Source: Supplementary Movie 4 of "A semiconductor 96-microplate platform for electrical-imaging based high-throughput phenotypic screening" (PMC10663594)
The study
The authors build a 96-well plate with a 64 x 64 electrode array (25 µm pitch, 1.6 x 1.6 mm) under each well, and use label-free impedance imaging to follow live cells in an incubator.

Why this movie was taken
It is part of a compound test on three cell types; this one is MDA-MB-231, a human triple-negative breast cancer line with a mesenchymal phenotype. The whole plate is shown (rows A-H, columns 1-12). Colours are impedance signals, not fluorescence: red, VF 250 Hz (barrier); green, VF 16 kHz (flatness); blue, inverse of LF 16 kHz (detachment). Yellow regions are epoxy spilled from the plate attachment, not cells. Cells were seeded at 0 h and compounds added at 26 h, in triplicate wells. Labels on the frames give media, DMSO, GSK 269962A, cytochalasin D, alisertib, gefitinib, vinblastine, anisomycin, paclitaxel, decitabine, bosutinib and dexamethasone, with concentrations. The printed clock runs from 0 to 72.07 h. Scale bar 500 µm.

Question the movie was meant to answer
How do the impedance images of these cells change over time before and after each compound and dose, compared with the controls?

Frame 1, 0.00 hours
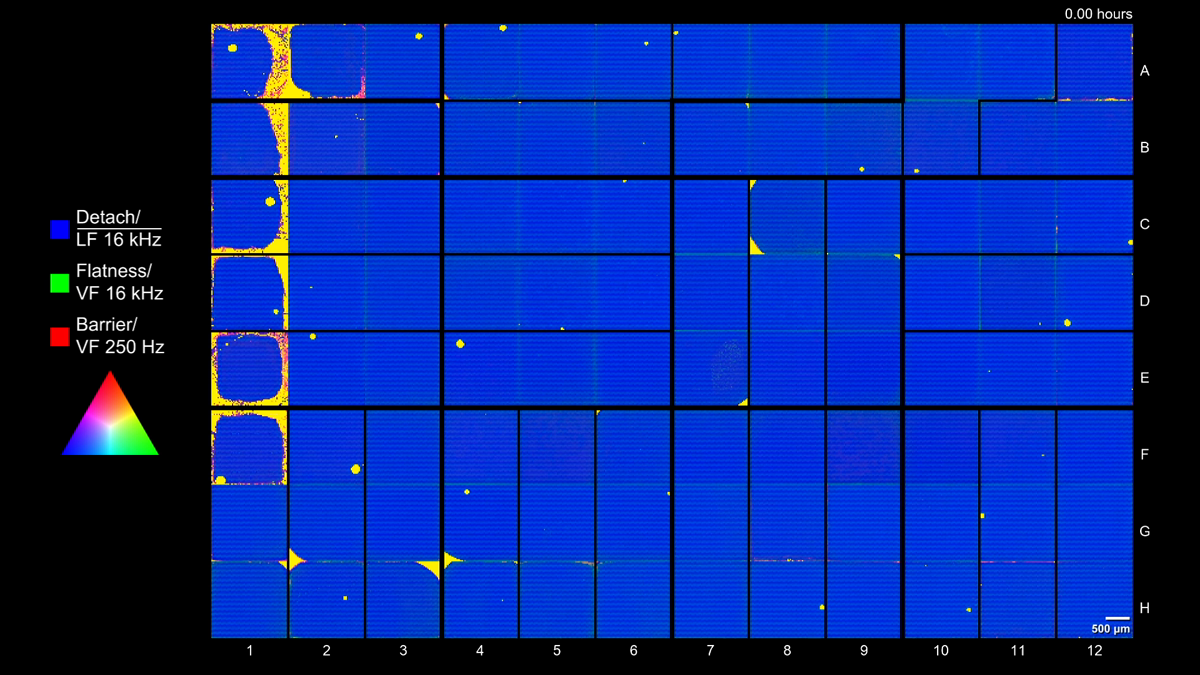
MDA-MB-231 cells have just been seeded and have not yet attached measurably. Almost every well reads as uniform detachment signal, meaning bare electrodes, with essentially no flatness or barrier signal. A faint speckled patch in well E7 could be early settling or a surface residue; one frame cannot tell. The solid borders in column 1 are epoxy, and the compact round high-impedance spots elsewhere are epoxy or perhaps trapped air, not cells.

Adherent cells normally settle, bind the surface through integrins, and spread as actin pushes the membrane outward. An attached cell obstructs current at the electrode, so detachment signal should fall, while flatness reports how thinly the cell spreads and barrier how tightly cells seal to the substrate and to each other. In other work this mesenchymal line has little E-cadherin and weak junctions, so I expect individual, motile cells and only a modest barrier.

At 26 h the compounds will test what maintains that state: actin (cytochalasin D), ROCK contractility (GSK 269962A), microtubules (vinblastine, paclitaxel), Aurora A and mitosis (alisertib), EGFR and Src/Abl signalling (gefitinib, bosutinib), translation (anisomycin), DNA methylation (decitabine) and the glucocorticoid receptor (dexamethasone). The uniform start means later differences before dosing will reflect attachment and seeding, a baseline for each well.

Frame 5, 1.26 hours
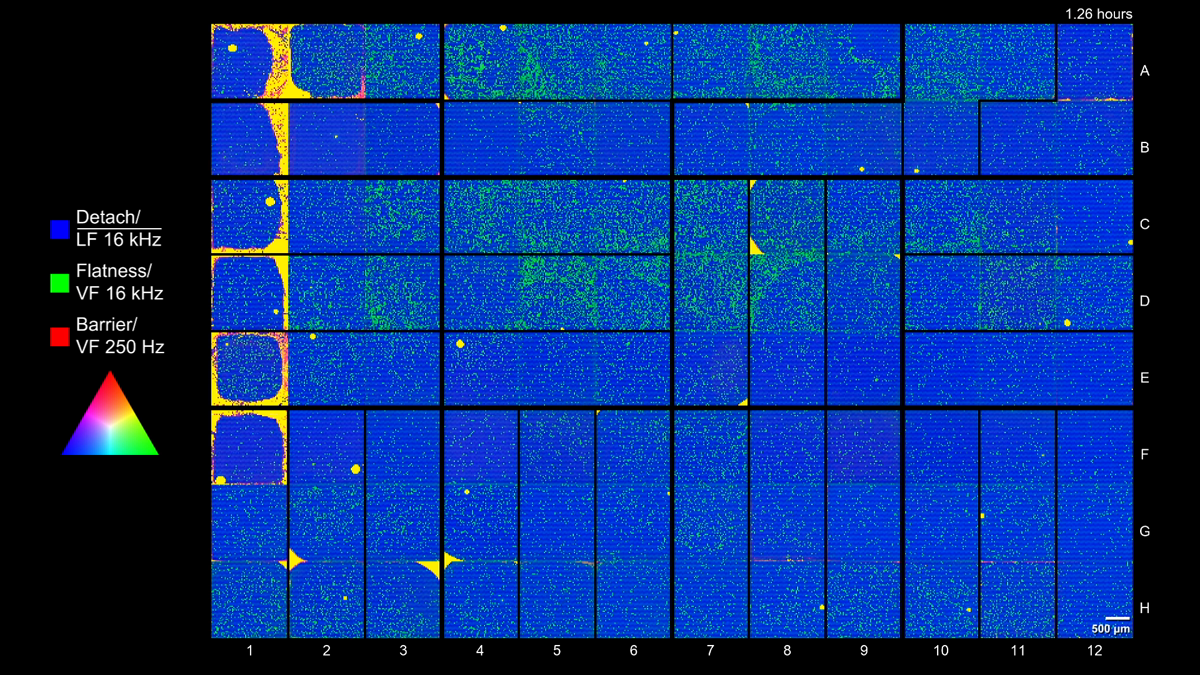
MDA-MB-231 cells are now landing and starting to attach across the plate. The electrodes still read as bare at 0.76 h. Scattered cell-scale flatness spots appear by 1.01 h and are clearly denser by 1.26 h, while the detachment signal falls beneath them. This lag and rapid rise probably combine settling through the medium with the first integrin binding and actin-driven flattening onto the electrodes. The rise could reflect more cells arriving, each cell covering more electrode, or both.

Barrier signal appears only faintly, and only on the electrodes that cells cover, which fits isolated, newly attached cells that still leave current paths beneath and between them.

Coverage is uneven: rows A, C and D lead, especially the central wells, while B and much of E and F lag. Because no compound is present, this probably reflects seeding density, dispensing order or local settling. The E7 patch was unchanged while other wells stayed bare, so surface residue is now more likely than early cells.

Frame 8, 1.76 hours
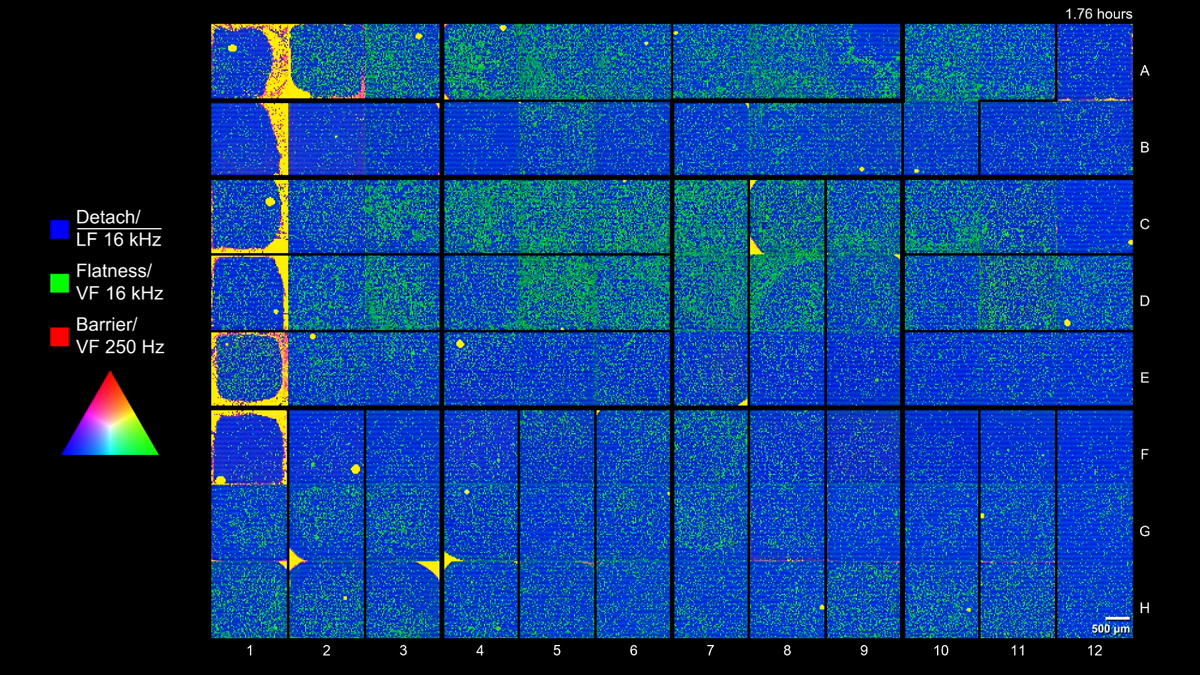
MDA-MB-231 cells keep attaching and begin to cover more of the electrode surface, with flatness rising steadily through 1.51 and 1.76 h and detachment signal falling in step. Two processes now seem to contribute. In sparse wells such as E4-E6, F4-F6 and much of G, new isolated cell-scale spots appear, which fits cells still arriving or making their first measurable adhesions. In the dense wells C4-C7 and D5-D6, spots join into patches, probably because actin-driven spreading brings neighbouring footprints onto adjacent electrodes, although at 25 µm pitch new arrivals filling gaps would look similar.

Joined flatness signal does not mean joined cells: the faint barrier signal on covered electrodes does not strengthen as the spots merge, so current probably still passes beneath and between them.

The leading wells stay ahead, while much of B and column 12 remain sparse. That persistence favours differences in local cell number over a simple delay in attachment, and such wells may enter dosing at different densities.

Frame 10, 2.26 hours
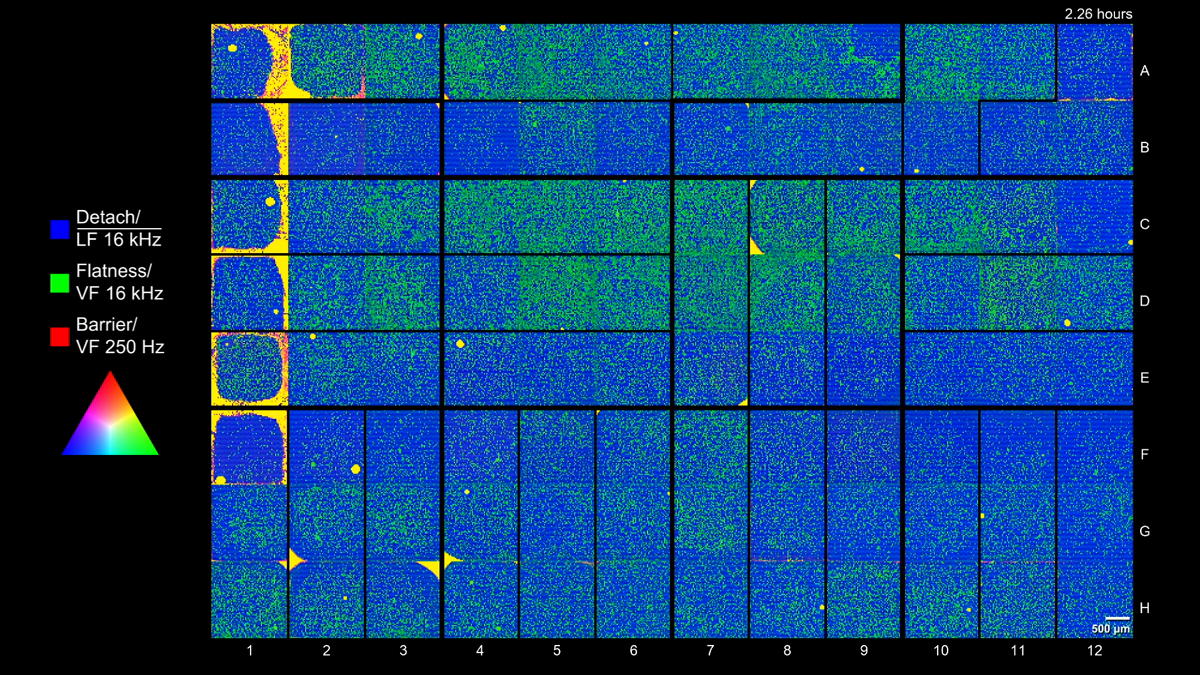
MDA-MB-231 cells are consolidating their attachment, and the change is now gradual: flatness rises only modestly between 1.76 and 2.26 h. Most cell-scale spots in wells such as G1, G2 and E2 keep their positions and fill in, with some new ones between them. This favours cells that have already landed and are strengthening adhesions and pushing out thin lamellae, with a smaller contribution from late arrivals. Adhesion growth and actin-driven spreading probably set the pace now more than settling does, although individual footprints are too close to the electrode pitch to prove it.

The cell-poor area in A9 keeps its dense, irregular edge, so migration has not visibly redistributed cells. That edge probably records uneven settling or fluid flow during seeding.

Barrier remains low in cell-covered areas, and the sparse wells, including most of B and F1, still lag. Their low cell number therefore looks increasingly likely to carry into dosing unless division or migration evens it out.

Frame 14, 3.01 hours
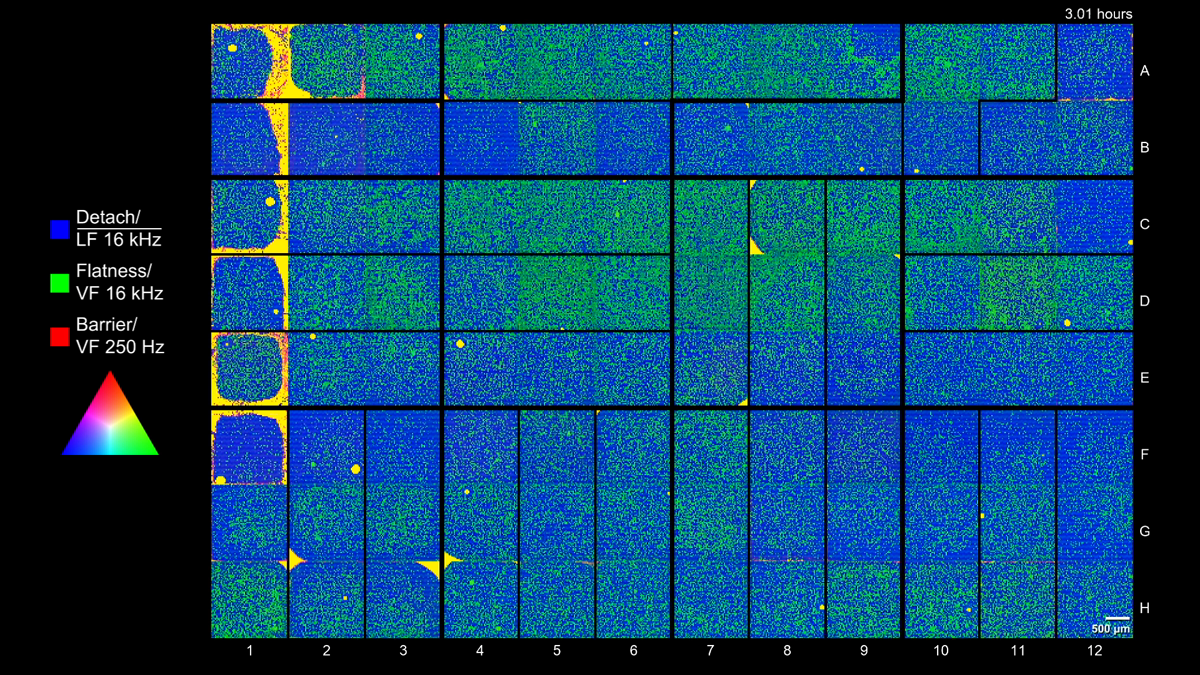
MDA-MB-231 cells are still spreading, but more slowly, with no new phase beginning. Flatness rises by small steps through 3.01 h, most in H1, C9, rows E and H and columns 9-12, where existing spots strengthen and the gaps between them narrow. The first wells to fill, C4-C7, change little, so their cells are probably nearing the footprint they can hold while later wells catch up. Because the pattern of spots largely holds, the gain probably comes from attached cells enlarging their adhesions and flattening actin-rich lamellae over neighbouring electrodes, with few new arrivals. Division is an unlikely source, since this line usually takes more than a day to double.

The cells also keep their seeding layout: the upper parts of F10-F12 stay sparser than the lower parts and the A9 edge persists, so any crawling is too short-range to even out density.

Barrier still does not rise with coverage. D11 carries a slight barrier tint that came up with attachment and sits on its covered electrodes, so its cells contribute. It still stops at the well border while similarly covered D10 lacks it, so electrode sensitivity probably sets its strength; F9 was already tinted before cells attached.

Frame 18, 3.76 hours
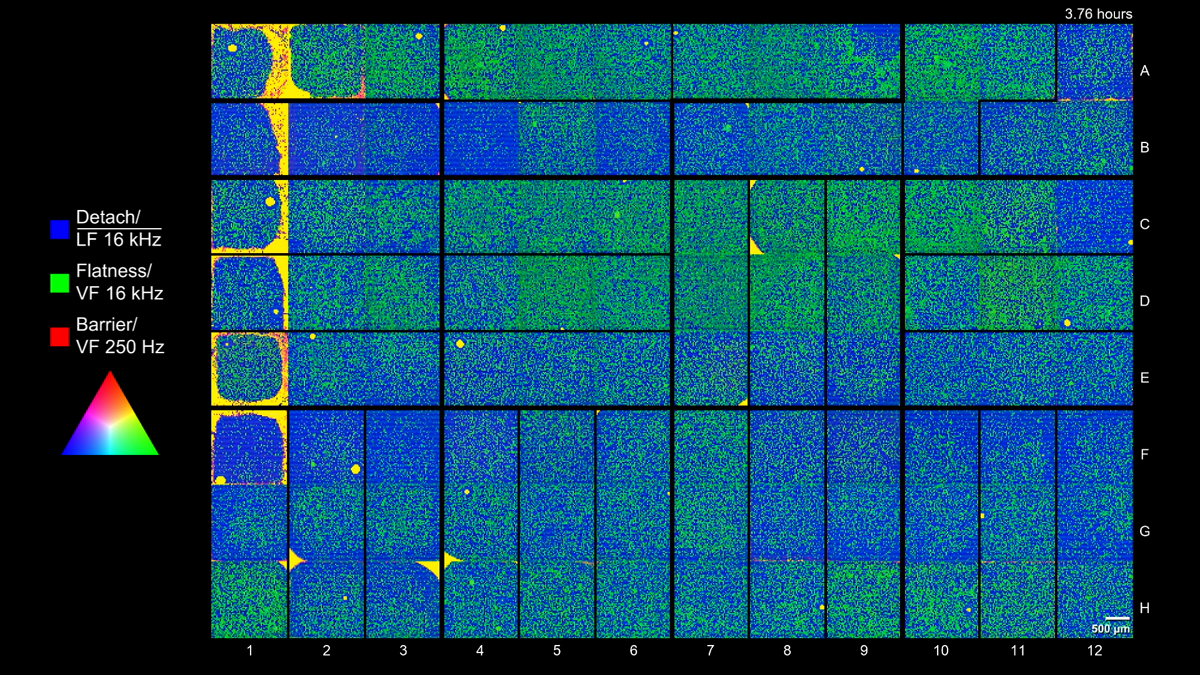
MDA-MB-231 cells continue the same slow spreading, and the gain is now clearest across columns 9-12 whatever their density. From 3.01 to 3.76 h flatness strengthens in dense C9-C11, in intermediate E10-E12 most of all, and also in sparse B12, C12 and F12, where the upper part gains nearly as much as the lower. The early leaders C3-C6 hardly change. Starting density therefore does not predict the gain. A later start on that side of the plate is more likely, perhaps from dispensing order or local temperature, with cells there still extending lamellae, probably through Arp2/3-driven actin growth anchored by maturing integrin adhesions. Late settling into the bare areas could add to it, and the two cannot be separated where single cells are close to the electrode pitch. Nothing here shows that neighbours stimulate each other.

The spot pattern is largely kept and the bare part of A9 barely shrinks, so long-range migration is still not evident. Barrier shows no general rise; D11 keeps its earlier tint within its borders.

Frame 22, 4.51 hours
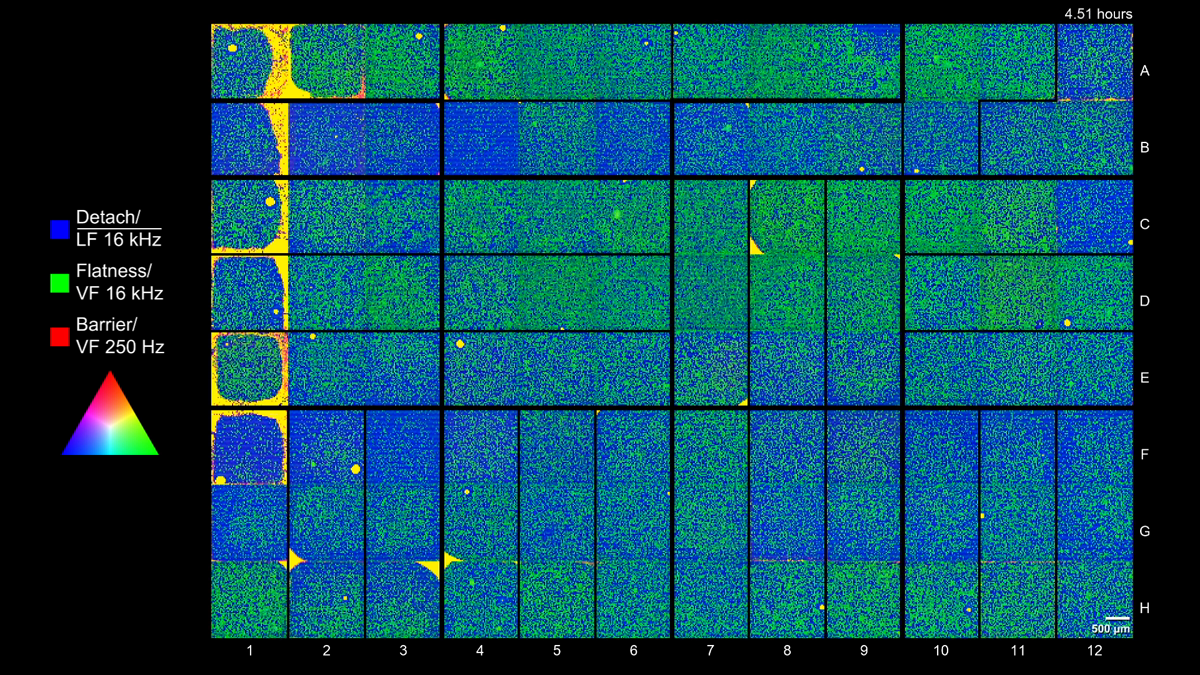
MDA-MB-231 cells are still spreading, a little more slowly than before and not yet at a plateau. From 3.76 to 4.51 h flatness gains most in C8, E10-E12 and parts of F9-F12, moderately in sparse C12, and hardly at all in the early leaders C4-C5 and D5-D8. Wells that filled first seem to have reached their limit, probably because membrane tension and adhesion turnover there balance actin-driven protrusion, though that force balance is a guess. In the later wells lamellae probably still creep outward, and slow loss of the remaining gaps would look much the same.

C12 and the upper part of F12 stay sparser than their neighbours, but they are filling too. The bare part of A9 has shrunk only slightly, so cells have not visibly crossed open space, although crawling over an electrode or two would be hard to see here.

Barrier does not change with this spreading: C8 flattens sharply while its barrier signal stays where it was, so flatter cells are still not better sealed.

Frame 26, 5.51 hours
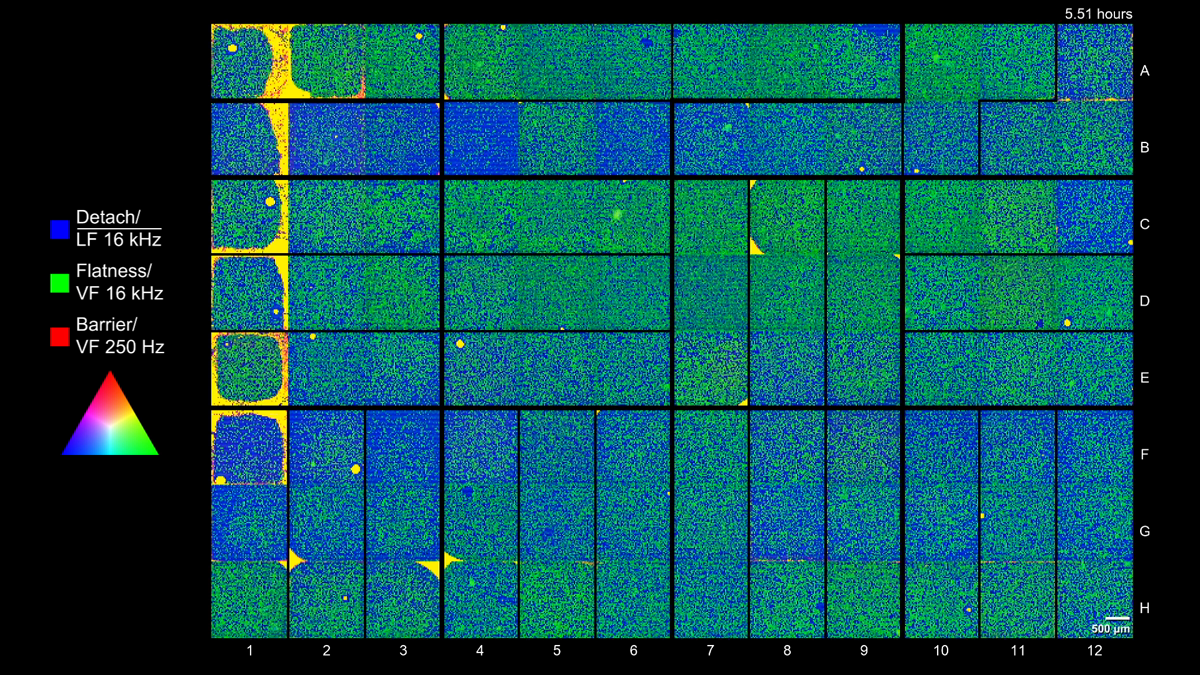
MDA-MB-231 cells spread more slowly again: flatness edges up between 4.51 and 5.51 h, chiefly in lagging wells such as C3, B1, E10-E12 and row F, while rows A and D level off. The spot pattern mostly holds, so lamellar extension by attached cells still explains it best.

Small round cell-free islands now stand out inside populated wells. In G4 and H8 a compact high-impedance spot disappears and leaves bare electrode, and in A6 and D11 the last bright centre of a similar patch is lost. Cured epoxy should not vanish, so at least these spots were probably trapped air bubbles that shrank or detached. Each had kept cells off the surface beneath it, which fits the sharp loss of signal without general detachment around it. Cells have not visibly entered these islands, so they can serve as small natural gap-closure tests of motility.

The sparse region of A9 now gives way, its bare area falling by about a third in this hour. The footprints bordering and scattered within it are spreading or moving over open electrode.

Barrier shows no general rise, so tight sealing is still not evident.

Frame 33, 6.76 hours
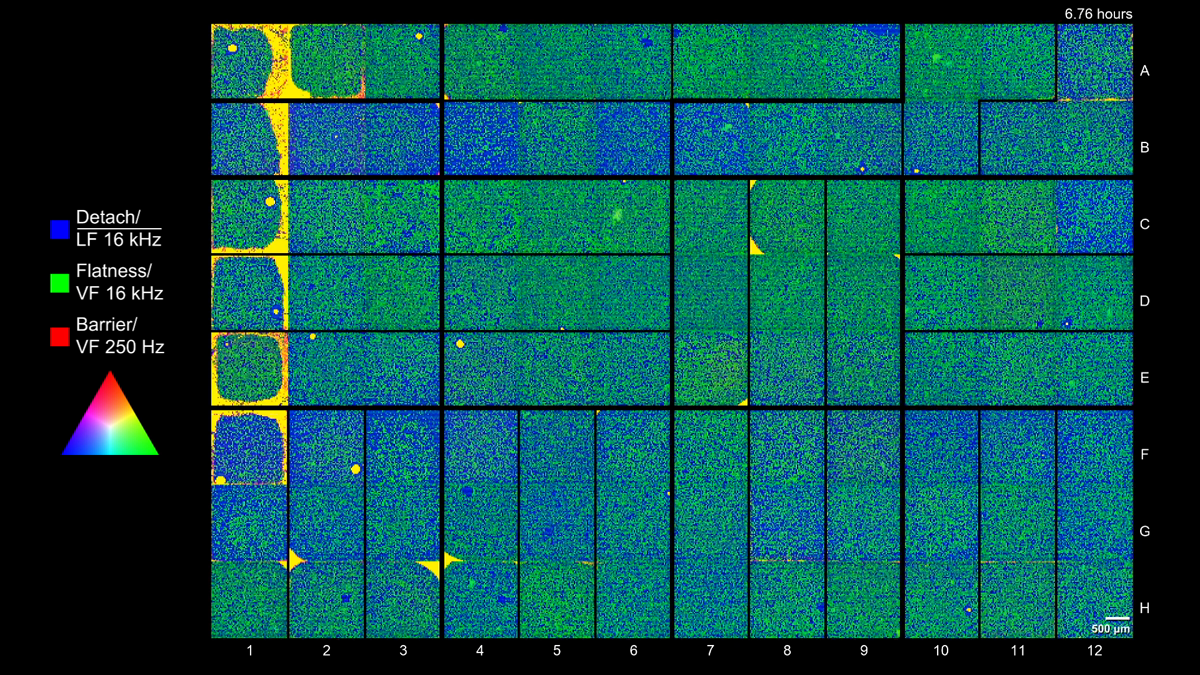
MDA-MB-231 cells are now reaching a spreading plateau. Wells that filled early, in rows A, C, D and H, stop gaining or slip back slightly by 6.76 h, which fits protrusion and retraction being nearly balanced in their cells. The wells that lagged catch up: B4, F3, B8 and G1 gain most and differences between wells narrow. Late spreading in slower wells therefore explains much of the earlier unevenness, although cell number still differs.

F3 shows this best. Its existing spots widen steadily from about 5.5 h to the end of this interval, bringing it level with F2 and F4, so its cells probably spread late; a temporary local cue such as temperature is possible.

More trapped patches are clearing: H2 loses its high-impedance centre, and the D12 patch shrinks inside a widening bare rim. This shrinkage strengthens the bubble explanation, because the newly exposed electrodes carry no cells.

Cells have narrowed the older islands in H8 and A6 only slightly. These gaps are roughly 100-200 µm across, and in other work this line crawls only tens of micrometres per hour, so the delay does not mean the cells are immobile. Barrier shows no general rise.

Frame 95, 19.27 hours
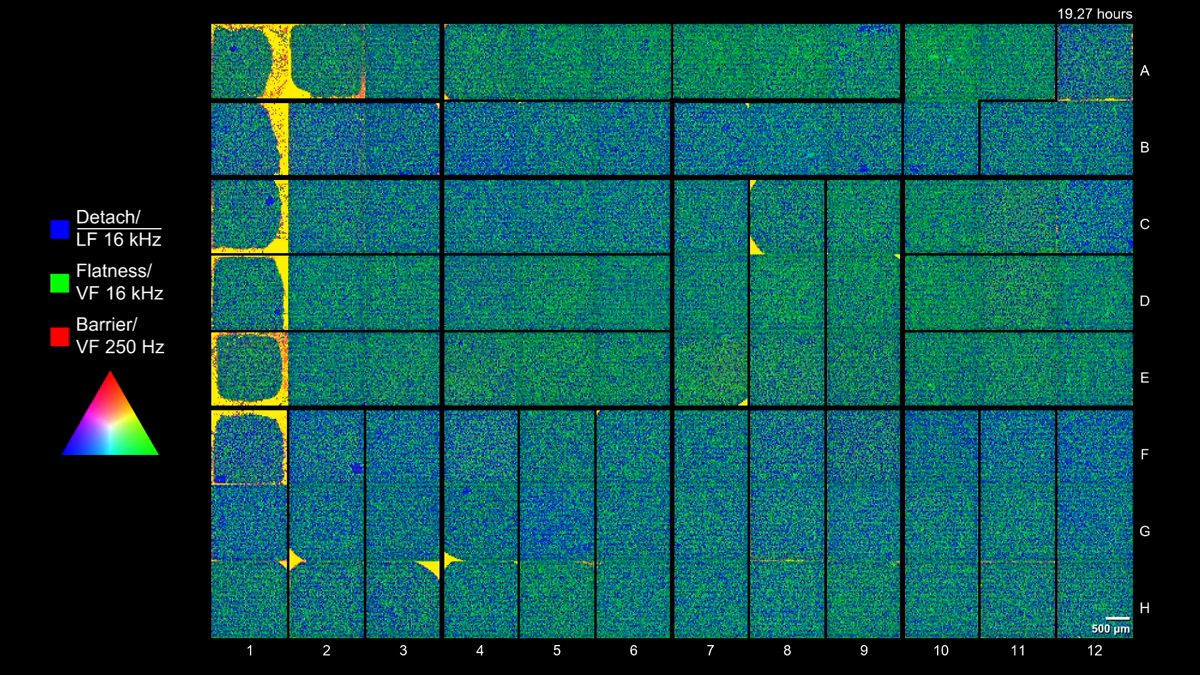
MDA-MB-231 cells have now redistributed across the electrodes, giving the first clear evidence of migration. By 19.27 h the islands in D11 and H2 have closed and those in H8 and A6 are nearly closed, while G4 is only about half filled. The E4 island, exposed by about 10 h, shrinks from roughly 190 to 80 µm across over the next nine hours, and H2 closes at a similar pace. Each margin therefore advances about 6-7 µm/h, probably by Rac-driven protrusion with adhesion turnover, perhaps with some division. The later-exposed F2 island does not narrow, and the A9 gap has shrunk to about a third of its area.

Strong flatness spots soften mostly between 6.76 and 13 h as detachment signal spreads out of the gaps into a finer, more even mosaic. Cells probably elongate and scatter, thinning their footprints; flatness then slowly recovers. Sparse B3-B4 fill in, so my prediction that seeding differences would persist strongly into dosing was too firm.

Barrier shows no general rise, and the tinted wells E4, E7 and D11 are essentially unchanged, so tight cell-cell sealing remains unsupported.

